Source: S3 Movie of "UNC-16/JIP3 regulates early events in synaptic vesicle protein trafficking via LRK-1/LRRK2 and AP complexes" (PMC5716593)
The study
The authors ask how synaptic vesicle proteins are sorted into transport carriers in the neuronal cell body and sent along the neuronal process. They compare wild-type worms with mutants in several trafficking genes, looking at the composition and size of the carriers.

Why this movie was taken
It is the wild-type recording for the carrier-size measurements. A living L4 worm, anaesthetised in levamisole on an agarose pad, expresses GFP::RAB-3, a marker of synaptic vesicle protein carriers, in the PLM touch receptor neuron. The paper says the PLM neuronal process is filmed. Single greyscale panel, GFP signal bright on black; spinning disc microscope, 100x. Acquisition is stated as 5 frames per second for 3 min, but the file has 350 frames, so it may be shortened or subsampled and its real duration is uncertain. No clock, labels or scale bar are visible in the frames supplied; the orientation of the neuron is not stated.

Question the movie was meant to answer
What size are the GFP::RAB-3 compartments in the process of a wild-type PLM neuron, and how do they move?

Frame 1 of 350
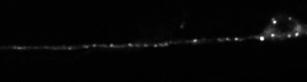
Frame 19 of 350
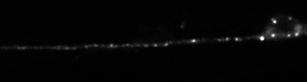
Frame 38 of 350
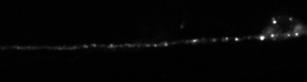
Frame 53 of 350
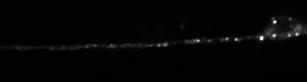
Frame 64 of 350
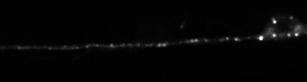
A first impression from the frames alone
A bright carrier shuttles within a bounded corridor and seems to return to the same few stopping places. Seen: the bright GFP::RAB-3 carrier never leaves a stretch about three spot widths long. It is near the outer stop in frames 1-40, near 82 and in 250-303. It is near a middle stop around frames 53, 90-120, 226-240 and 320. It is near the inner stop in frames 170-210 and 347-350. The notes treat these as separate reversals; together they look like repeated visits to preferred places with faster transits between them. Inference: fixed features such as microtubule ends, actin patches or a local membrane partner may catch it, or a tether may set the corridor length. A plain tug-of-war would give reversals but not preferred stops. Identity is uncertain through frames 53-97, when carriers overlapped.

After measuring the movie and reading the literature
Wandering carrier shows no preferred stopping places
A fluorescent cargo packet in a worm nerve fibre really does move back and forth over a short stretch, but tracking gives no evidence that it returns to particular stopping places, and early in the movie two packets overlapped there.

The first reader saw a bright GFP::RAB-3 carrier near the PLM cell body moving between three stopping places inside a short corridor. The back-and-forth movement is real. The three places are not supported and the corridor is not established. All of this rests on one carrier in one worm, and neither motors nor tracks were imaged, so the cause is untested.

I tracked the carrier through all 350 frames. It stays within about 191.0-202.5 px, roughly four spot widths, while a fixed spot nearby varies by 0.25 px. The carrier itself moves, alternating long pauses with faster steps.

The pauses do not fall on three sites. Visits called 'middle' average 197.6, 198.5 and 199.3 px; 'outer' visits average 194.6, 193.1 and 192.3; two further pauses were not listed. Only 3 of 9 pauses lie within 0.5 px of another, non-adjacent pause, against 4 expected by chance. Changing the pause definition, correcting with the reference spot or dropping the first 85 frames never gave more revisits than chance (p 0.47-1.00 in 12 of 12 variants). Occupancy is no more concentrated than resampled random reversals, whereas exact three-stop simulations are detected. The test loses power if stops are blurred by 0.6 px or number four or more.

Confinement is undecided. Unbounded resampled motion covers a similar range (p=0.11-0.17; 0.30-0.52 after frame 86), but the displacement plateau is borderline (p=0.08-0.09). I count that against my reading.

Identity fails early, as the reader feared. At frames 49-64 the spot resolves into two carriers; they close up, and one leaves outward, reaching 168 px near frame 105. Greater brightness before frame 49 suggests, but does not show, that they were already superimposed.

The source paper does not discuss pausing or reversal, but plots it. Fig 2a's wild-type kymograph shows wavering tracks and a carrier that moves off and partly returns; S2a Fig shows wild-type RAB-3 carriers meandering and reversing. The nearest paper I opened reports pooled RAB-3 carriers pausing at recurrent sites read as microtubule ends in another worm neuron. Reversals and stalling in crowded axons are reviewed elsewhere. Other movies could not test preferred stops; S6 shows one similar wanderer by eye.

Conclusion: most likely ordinary stop-and-go transport, with early overlap of two carriers adding to the impression of repeated stops. Switching between opposing motors is an inference.

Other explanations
1. Preferred stops at fixed features (microtubule ends, actin patches). For: GFP::RAB-3 carriers pause at inferred microtubule ends in another C. elegans neuron (PMC7873188). Against: 3 of 9 revisits versus 4 expected; no persistent bright marker at stops when the carrier is away (background about 86-110 across the corridor). About 8% as loose or numerous sites, about 2% as three exact stops. Needed and not possible: co-imaging of tracks, more worms.
2. Tether or walls. For: never leaves in 350 frames; MSD plateau p=0.08-0.09. Against: range p=0.11-0.17, and 0.30-0.52 after frame 86. About 9%; not excluded by one track.
3. Worm or neurite movement. Against: fixed spot SD 0.25 px; neighbour's 5-frame steps correlate 0.18 with the carrier's. For: neighbour position correlates 0.85, but through a few slow shifts. About 1%.
4. Mistaken identity. Overlap is shown for frames 49-83, only suggested by brightness for 1-48. It explains part of the early 'outer stop', not the later visit (250-306), which is the single remaining carrier. Removing frames 1-85 does not rescue the stops.

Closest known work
Nearest opened: PMC7873188. GFP::RAB-3 carriers in C. elegans DA9 pause at recurrent places taken as microtubule ends; reversals in under 2% of pauses at random positions, only slightly more at ends. Same marker and idea of fixed pause places; differs in neuron, in pooling many carriers per site, and in following motile carriers. Left as new here: nothing positive, only that one back-and-forth carrier shows no detectable preferred stops.
PMC6823667 (opened): review of stalling at actin-rich regions and stationary cargo, and of reversals helping cargo round obstacles; no single-carrier dwell map.
PMC13083050 (Sood et al. 2018; tried, not available): known only through that review.
PMC10662051 (abstract only): kinesin-3 and dynein on vesicles give runs, pauses and reversals without regulators.
PMC4230729 (opened): mislocalised synaptic vesicles in PLM of a tubulin mutant move little; no preferred stops.

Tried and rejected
Drift and duplicate frames, neurite motion, residual marker at stops, clustering with four dwell definitions and three versions of the track, occupancy and range against resampled nulls with positive controls. Single-Gaussian fits failed at frames 49-83 (width to 3.7 px), so two-Gaussian fits were used for identity there. Limits: nulls resample this track's own steps and so inherit its pauses; reflecting walls sit at the observed limits; reference correction added noise because passing carriers disturb the reference spot. The low full-track concentration (p 0.95-0.97) is not claimed as unusually smooth: after frame 86 it is average (p=0.47). Pixel size and frame interval are unknown, so no micrometres or speeds are given.

